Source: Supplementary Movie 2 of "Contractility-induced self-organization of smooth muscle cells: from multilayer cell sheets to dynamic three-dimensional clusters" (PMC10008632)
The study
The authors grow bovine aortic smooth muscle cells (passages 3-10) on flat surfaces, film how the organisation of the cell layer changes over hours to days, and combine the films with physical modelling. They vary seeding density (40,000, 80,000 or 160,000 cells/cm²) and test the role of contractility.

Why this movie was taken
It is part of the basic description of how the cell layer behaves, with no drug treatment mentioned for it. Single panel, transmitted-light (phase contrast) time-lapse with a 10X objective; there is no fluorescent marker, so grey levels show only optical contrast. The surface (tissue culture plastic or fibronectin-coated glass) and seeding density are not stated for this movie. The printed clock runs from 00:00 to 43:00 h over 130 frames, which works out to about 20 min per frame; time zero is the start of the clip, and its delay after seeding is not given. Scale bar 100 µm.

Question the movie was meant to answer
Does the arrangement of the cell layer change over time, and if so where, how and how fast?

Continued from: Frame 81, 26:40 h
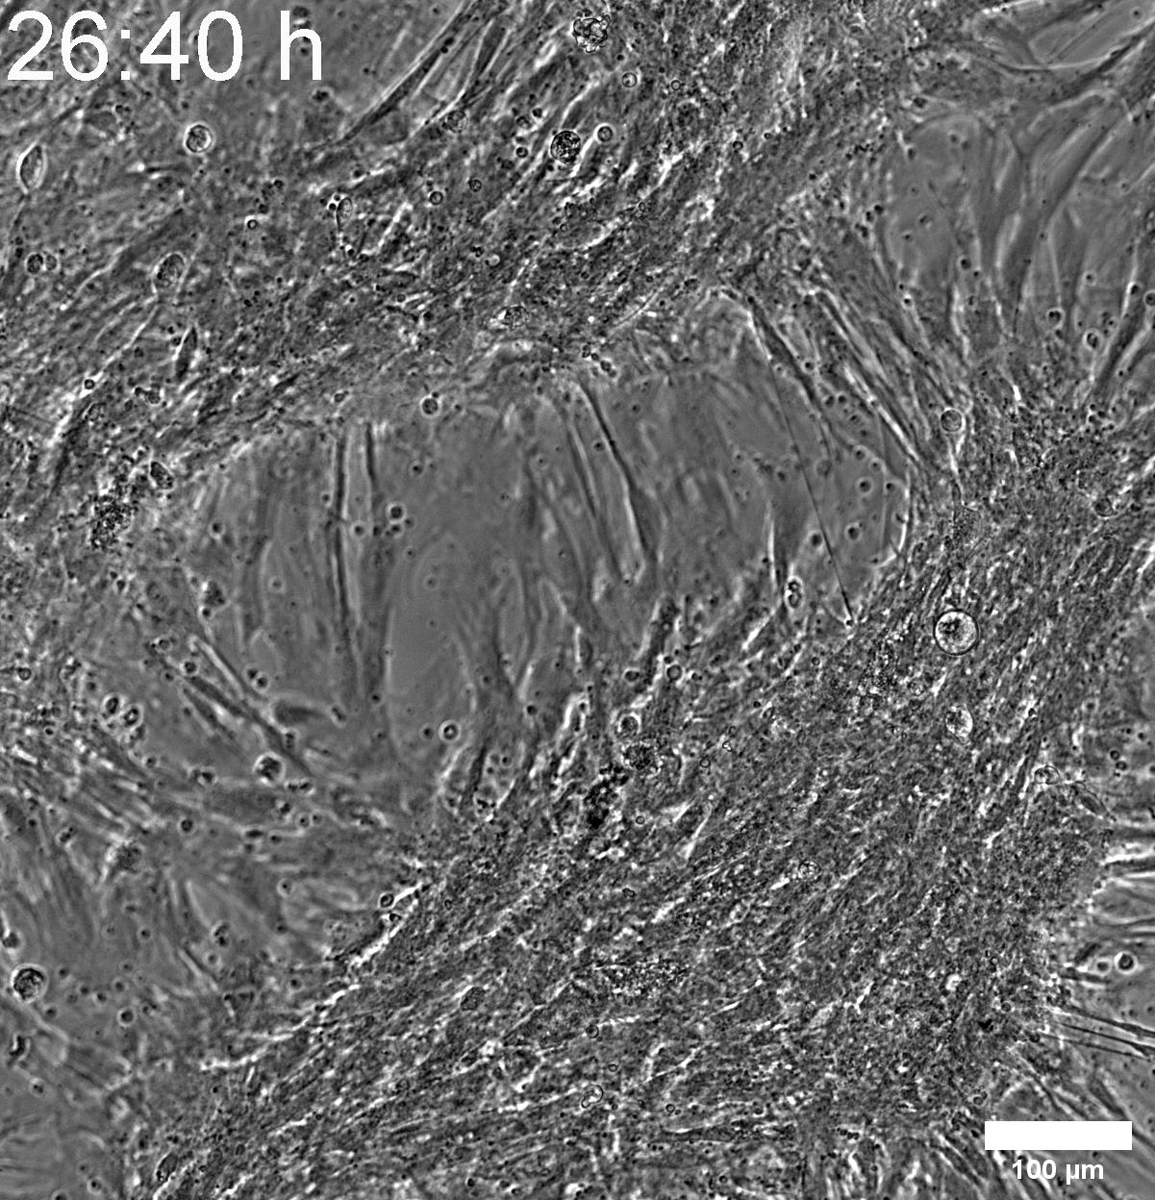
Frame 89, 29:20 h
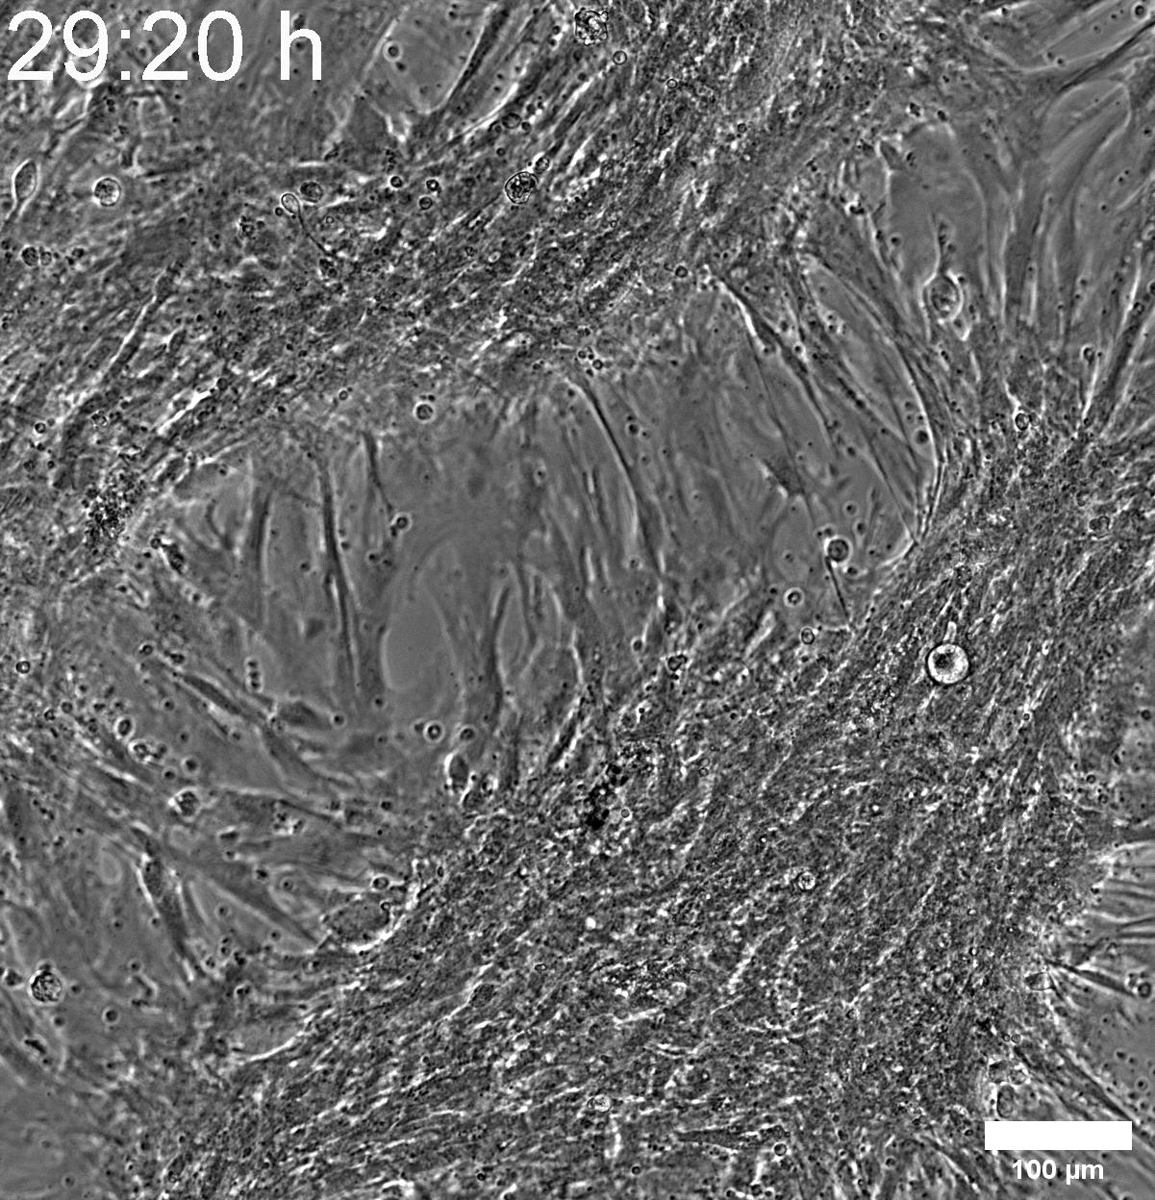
The contractile sheet is again isolating strands from the bridge, this time by splitting it internally. A clear gap, up to about 40 µm across, now separates the innermost taut strands from the smooth arc behind them. The arc has shifted outward by about 20 µm, but the strands remain attached at both ends. This is the stage that preceded earlier losses, so load is probably being shared unequally between strands and arc.

Most of the remaining tether beside this face is lost. Only a short piece stays at the lower rim, and the bridge survives, in keeping with a minor load.

At the upper outer margin, the predicted failure has happened: by 27:00 the slender cords' lower ends have withdrawn about 40 µm and bunched into a bright edge, fast enough to favour recoil. The space beside them then stays clear.

Floor cells remain dynamic: one of a pair in the main hole shortens to a tapered remnant, so not all are spreading to recolonise the surface.

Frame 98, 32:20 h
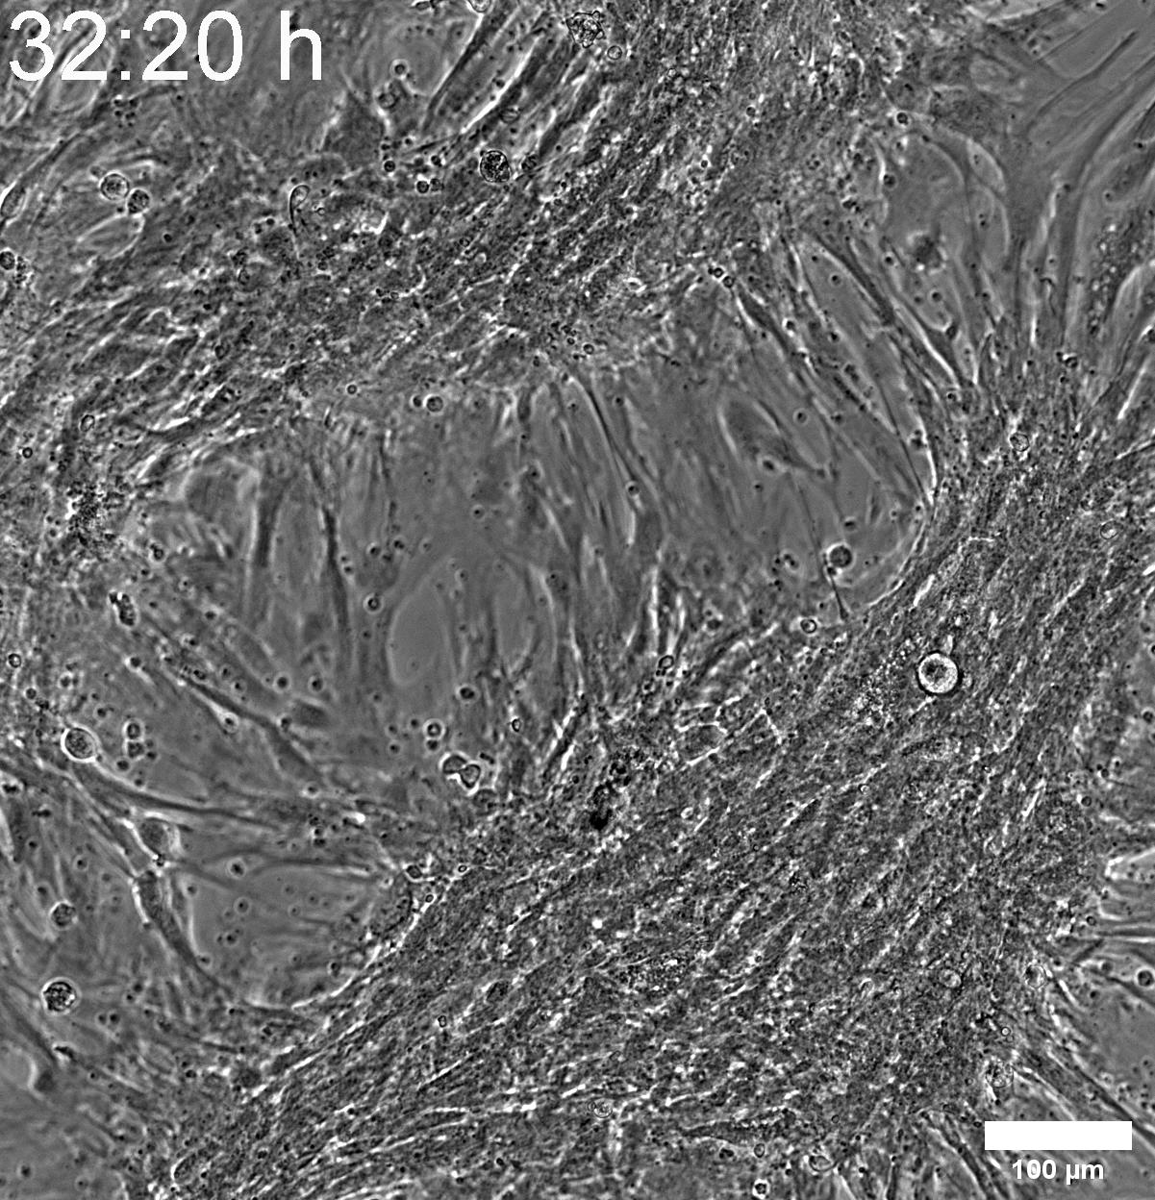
The tension that tears the sheet also acts on the cells left behind. Between the main hole and the side gap, a spindle cell roughly 150 µm long still reaches the lower rim at 31:20, its end drawn thin. By 31:40 that end has pulled back by about 90 µm, and by 32:00 a compact body sits near the cell's other end. So much shortening within 20 min fits loss of an adhesion and recoil, and my earlier picture of floor cells as simply staying put was too broad. A second spindle beside it shortens into a round body between 31:20 and 32:00, either detaching in the same way or entering mitosis.

Cell number may be rising as contacts are lost. A cell at the lower rim rounds by about 30:00 and appears as a pair by 31:20, and a round cell in the opposite clearing appears as a pair by 30:20; both are probably divisions.

At the bridge's inner face, the innermost strands no longer cross the lower part of the gap, while the arc behind them barely shifts and has probably taken their load. The bridge survives, and spread cells in the opposite clearing still do not form a thick sheet.

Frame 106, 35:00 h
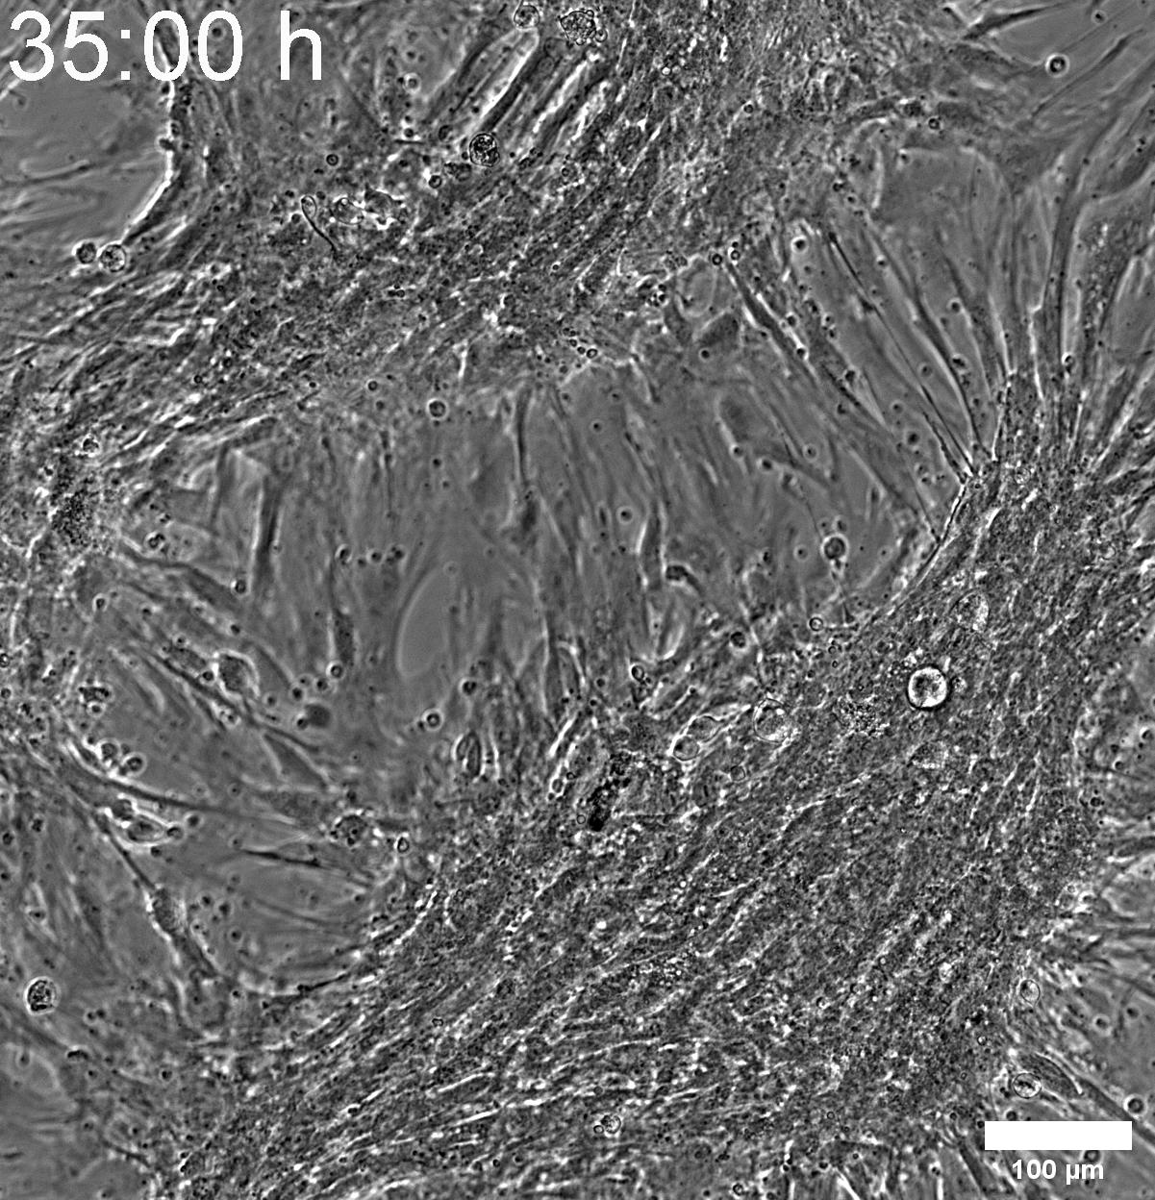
The contractile sheet has now failed along another stretch of the outer side of the thick band above the main hole, nearer the side gap than the retraction of 27:00. A smooth edge appears there by 33:40, sweeps roughly 55-60 µm toward the hole between 34:00 and 34:40, then nearly stops. That speed, about 85 µm/h, is close to the first tear and again favours recoil over crawling. Two rounded bodies at the moving edge are carried along by some 40-50 µm, whereas tissue deeper in the band moves less than 10 µm and its face toward the main hole barely shifts. The band is therefore probably being compacted from its outer side, and its new margin is bright and concave, with thin cells left on the exposed floor.

At the bridge, the inner arc gradually splits into a fan of taut strands converging on a point, and its margin moves outward by about 20-25 µm, but strands still span it.

A floor cell inside the main hole loses its upper extension between 33:40 and 34:00, probably another local loss of adhesion.

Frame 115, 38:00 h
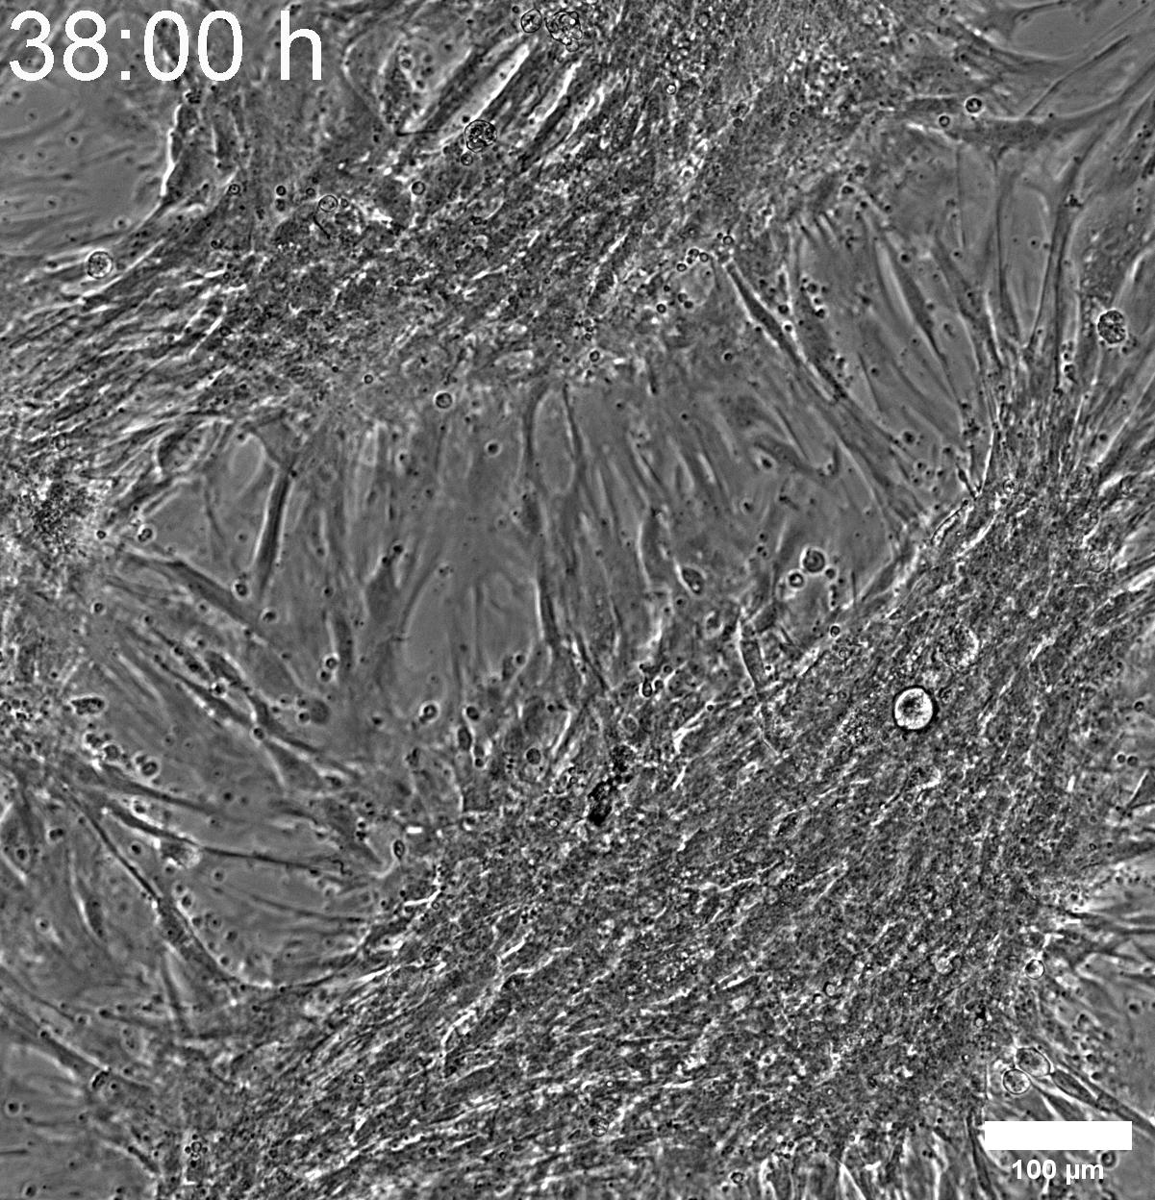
The contractile sheet is back near balance: the fast retraction above the main hole does not resume. Its new outer margin stays almost fixed, and streaks of thin, spread cells become clearer on the floor it exposed. The remaining adhesions probably now hold the residual tension, although why they hold is not visible.

The bridge keeps changing without recoil, its lower tissue creeping into the sheet at only about 4 µm/h. By 38:00 most thin threads that converged on its pointed lower end are no longer distinct. Separate spindle cells lie in their place and clear gaps widen at its upper end, yet the rim hardly shifts. Those threads therefore probably carried little load, with the outer strands still spanning.

Floor cells continue to spread and divide. One at the main hole's end keeps a broad, flared contact with the band's rim. A rounded cell nearby becomes a pair by 36:00, and both bodies elongate and flatten from about 37:00, most likely a division whose daughters re-attach. This strengthens the case for partial recolonisation by individual cells, but no thick layer returns.

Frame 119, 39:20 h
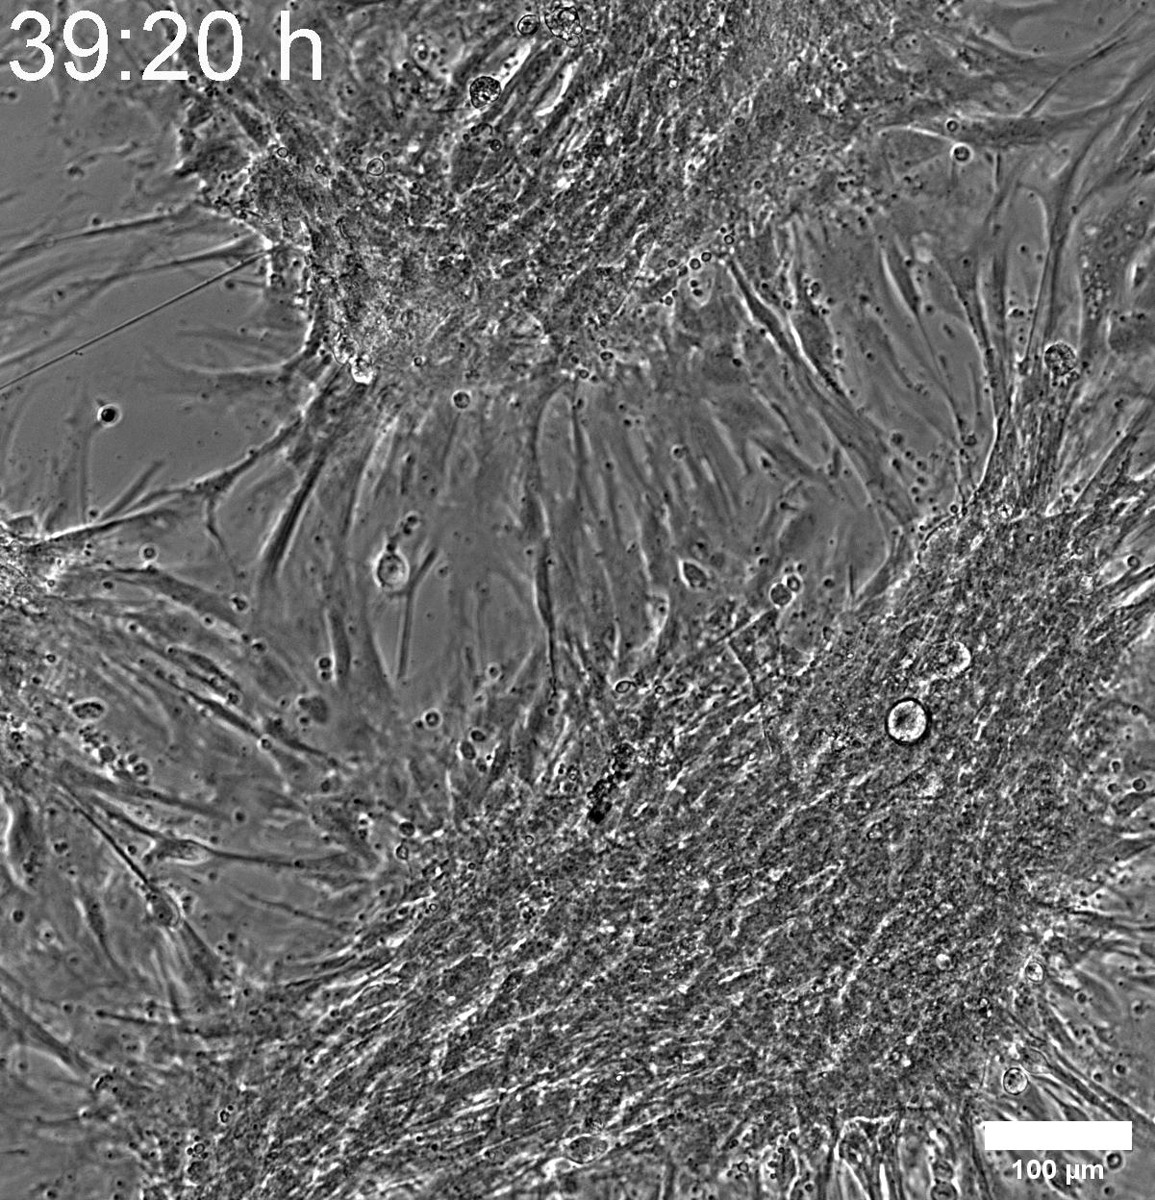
The contractile sheet ruptures again, this time across the limb of the thick band that ran above the main hole toward the side gap, so my last note mistook a pause for balance. Its aligned cells hold until 38:20 and separate into strands around clear slits by 38:40. By 39:00 roughly 200 µm of tissue has cleared, and both ends have drawn back. Opening that fast, about 600 µm/h, is far beyond crawling and fits elastic recoil. The rim then moves only about 30 µm more by 39:20, a slowing expected as stored tension dissipates.

The band gathers into a dense, bright, concave edge, and slits between its upper strands narrow, probably because it is unloaded and compacting. Two straight threads first span the gap; one is gone by 39:20. Thin floor cells and one tapered arc persist, still separating the new opening from the main hole.

Inside the main hole, a spindle cell shortens and rounds, either entering mitosis or losing adhesion.

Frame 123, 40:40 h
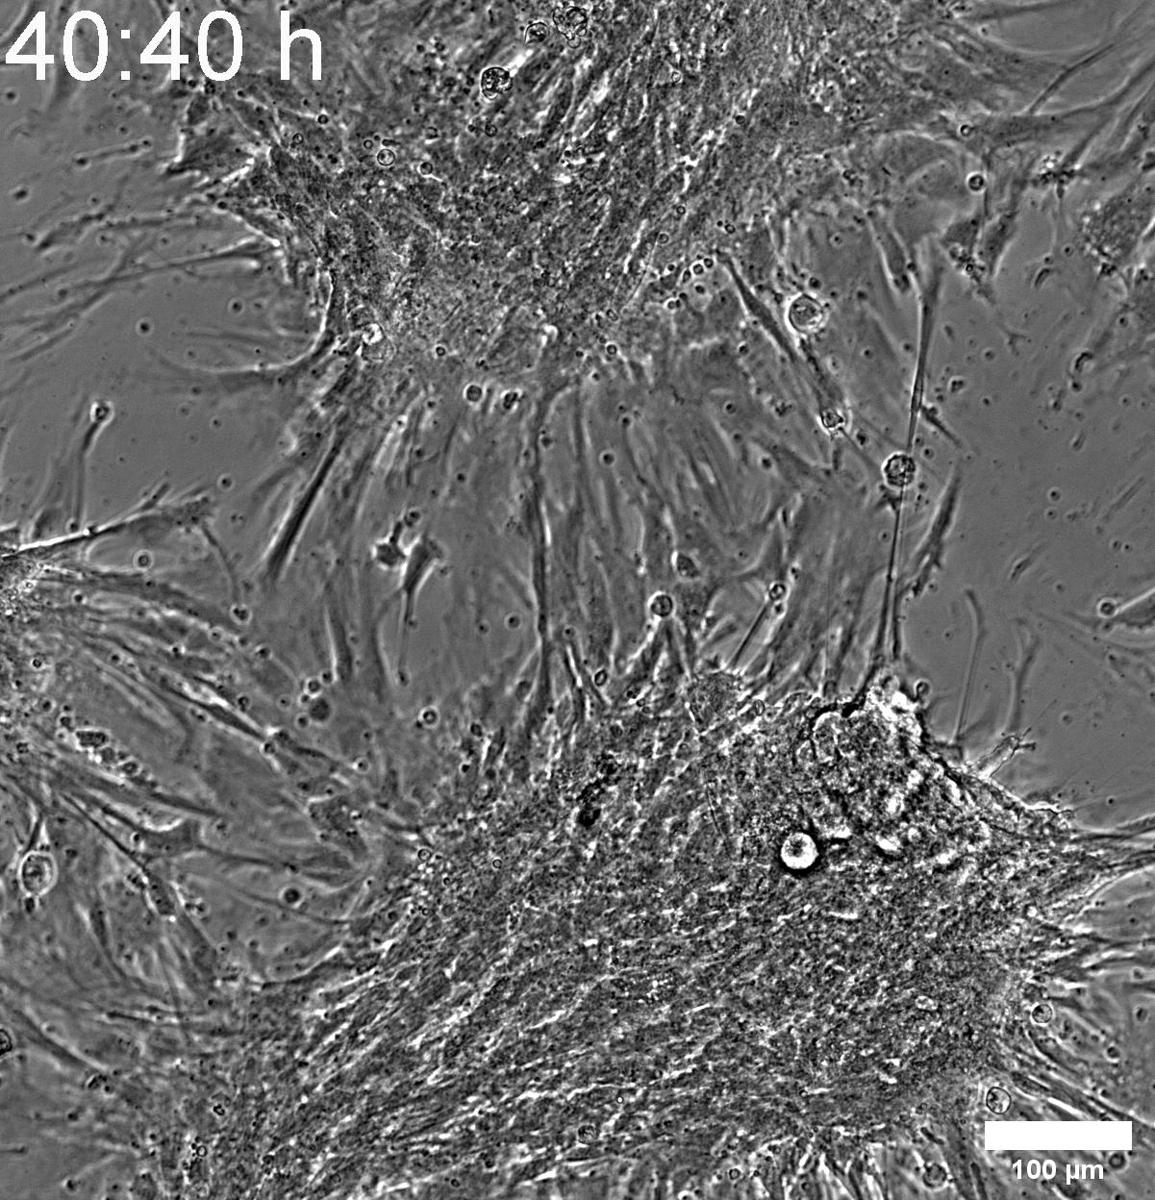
The contractile sheet finally loses its bridge, in the most violent recoil so far. Its outer flank fails first: tissue beside the bridge's lower end withdraws by 40:00, leaving a smooth edge and straight cords. The remaining cells are drawn into a narrow, aligned neck, probably carrying the transferred load. By 40:40 the neck has parted and its lower end has retreated roughly 150-200 µm, above 450 µm/h. A rounded body riding on the sheet moves about 15 µm per 20 min as the neck forms, then about 80 µm in the last interval, so the tissue itself snaps back. Its corner becomes bright and creased, suggesting buckling and thickening as it compacts. One beaded tether and a few thin cells remain across the clearing.

Near the side gap, the tapered arc has also broken by 39:40, joining that opening to the main hole. The rounded cell in the hole now appears as two small, irregular bodies, which favours division over simple detachment.

